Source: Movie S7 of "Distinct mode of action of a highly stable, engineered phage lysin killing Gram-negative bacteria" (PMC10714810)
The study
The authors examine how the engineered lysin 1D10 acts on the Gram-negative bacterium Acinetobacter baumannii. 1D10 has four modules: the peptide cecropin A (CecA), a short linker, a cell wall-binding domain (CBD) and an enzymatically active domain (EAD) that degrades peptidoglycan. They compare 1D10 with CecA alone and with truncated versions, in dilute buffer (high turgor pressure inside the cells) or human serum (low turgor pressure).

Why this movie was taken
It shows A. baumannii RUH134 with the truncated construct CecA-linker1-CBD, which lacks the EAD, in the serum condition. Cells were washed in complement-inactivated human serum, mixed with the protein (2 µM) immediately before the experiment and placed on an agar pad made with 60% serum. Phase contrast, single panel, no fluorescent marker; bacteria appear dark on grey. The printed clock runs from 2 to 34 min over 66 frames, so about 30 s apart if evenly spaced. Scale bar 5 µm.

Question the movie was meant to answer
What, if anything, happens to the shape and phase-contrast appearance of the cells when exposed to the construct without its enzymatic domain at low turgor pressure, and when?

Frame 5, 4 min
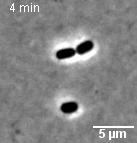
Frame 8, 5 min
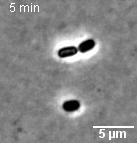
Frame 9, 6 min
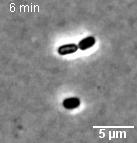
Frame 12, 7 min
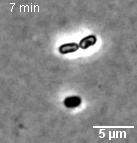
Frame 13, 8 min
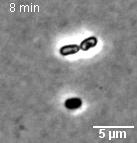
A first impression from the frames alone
Phase contrast goes dark, pale-cored, then nearly dark again, with the halo rising and falling alongside, and no cell empties. Seen: each cell goes from uniformly dark to a pale core inside a dark rim, then slowly back to mostly dark. Halos strengthen as cores pale and weaken as they darken. Known: a leaking bacterium should lose both darkness and halo, and phase contrast can reverse in an object with a very long optical path. Inference: the cytoplasm over-condenses and then loses density. A two-step permeability change could do this: small ions leave first and water follows, then external salts enter and water returns against the trapped macromolecules while the wall prevents bursting. The background does not predict a largely reversible change, and in a still image the late cells could be mistaken for untreated or recovered ones.

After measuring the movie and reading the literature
Dying bacteria turn pale, then dark again
In serum, five of five closely tracked bacteria exposed to membrane-attacking proteins turned pale inside while the bright halo around them strengthened, and then darkened again, four of them until they looked almost untreated; why they do so is untested.

What causes this cycle is untested: no movie measures refractive index, mass or uptake, and my optical model is uncalibrated.

The observation itself is real. In 3 of 3 bacteria the interior goes from black to a pale core in a dark rim, then back to nearly black by 34 min. Paling begins at 5, 6.5 and 10 min and half-reverses at 15 to 20 min, so a focus sweep or display change cannot produce it. The background stays at 125-130 except in one bright frame.

The halo is the informative part. In an outer ring with few clipped pixels it rises 1.7 to 1.8-fold in 3 of 3 cells; it returns fully in the isolated cell and by about three quarters in the touching pair. A cell that merely lost its contents should lose its halo. In a simple wave-optics model, leakage and defocus weaken the halo, whereas a rising optical path gives the pale core, dark rim and stronger halo together. The reader's idea of contrast reversal is therefore supported.

The reader's osmotic mechanism is less secure. Water loss at constant mass pales the modelled core but leaves the halo flat in 4 of 4 optical settings. Yet the isolated cell does lose about 10% of its area, which the fixed-size model does not predict, so some real shrinkage is likely. Extra material is one possible source: LL-37 reaches about 90 mM inside E. coli. Nothing here identifies it.

Other measurements are mixed. With 1D10 in serum 2 of 2 cells cycle, one incompletely, but the halo is lower on the return at the same core grey, so material may be lost. With cecropin A in serum the return is partial, no halo rise is measurable and the grey scale drifts. In dilute buffer 0 of 9 tracked groups returns, but those movies last only 12 to 20 min; halos rise there too, and in one cecropin A group the halo falls back while the core stays pale. Whether the return belongs to serum is thus open.

The return is not a restoration: 3 of 3 cells end wider and 2 of 3 shorter, and no growth is seen.

The paper reports the paling only. Fig. 2 stops at 17 min, before most of the return, and untreated cells stay dark. Fig. S2's graph was not seen. The nearest other papers opened describe shrinkage at permeabilization and peptide uptake, not this cycle. The lesson stands for these cells: a late still image could pass a treated cell as untouched. Quantitative phase imaging with labelled protein would separate water loss from uptake.

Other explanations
1. Contents leak from the start: about 0.15 for the paling step. For: depolarization in the paper; S3 decoupling. Against: leakage lowers the halo in the model and the halo rises in 5 of 5 serum cells in S4 and S7. Leakage remains quite possible during the darkening step, especially in S4.
2. Water loss at constant mass, then water return: about 0.3 as main cause. For: about 10% area loss in cell 2, shortening in 2 of 3, late widening in 3 of 3. Against: flat halo in the model.
3. Uptake of peptide or protein, then partial loss or dilution: about 0.2. For: LL-37 reaches about 90 mM inside E. coli. Against: no label here; LL-37 is retained after rinsing, so the return needs another step; the halo also rises in dilute buffer without a return.
4. Focus drift or display scaling: <0.05 here. Cells switch minutes apart in the same frames; background 125-130 apart from one frame. In S5 background goes 146-202-182, a real confound there.
5. Pad drying: unlikely, since half-return times differ within a field (15, 18.5, 20 min here; 16.5 and 26 min in S4).
6. Recovery of living cells: no elongation seen, but the paper reports only 1.1 log killing after 1 h for this construct, so viability of these three cells is unknown.

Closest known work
Nearest opened: PMC10714810 (source): forward paling reported; left as new are the return to dark and the halo rising and falling with it.
PMC5509375 (opened in passages): LL-37 on E. coli; cell shortening coincides with outer, then inner membrane permeabilization, attributed to osmolyte loss; cells asynchronous. No paling cycle found in the passages read.
PMC6338858 (opened in passages): LL-37; shrinkage, frozen cytoplasm, about 10^8 peptides per cell (about 90 mM), lasting retention. No reversing phase contrast found in the passages read.
PMC6298785 (abstract opening only): absorption and retention of LL-37. PMC3325977 (abstract opening only): E. coli volume after hyperosmotic shock.

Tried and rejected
First optical simulation had the wrong phase sign and was discarded; corrected in checks. The output of a check was cut off before its leak and defocus cases, which were rerun in a check. My earlier statement that outlines shrink artificially as halos brighten was wrong: the model gives a slight rise in area, so it is withdrawn. First segmentation merged the pair; replaced. Near-halo clipping led to the far ring. S5 halo unusable. Ten literature searches; those for cecropin A and melittin single-cell work missed the studies sought, so absence in print is weakly tested.

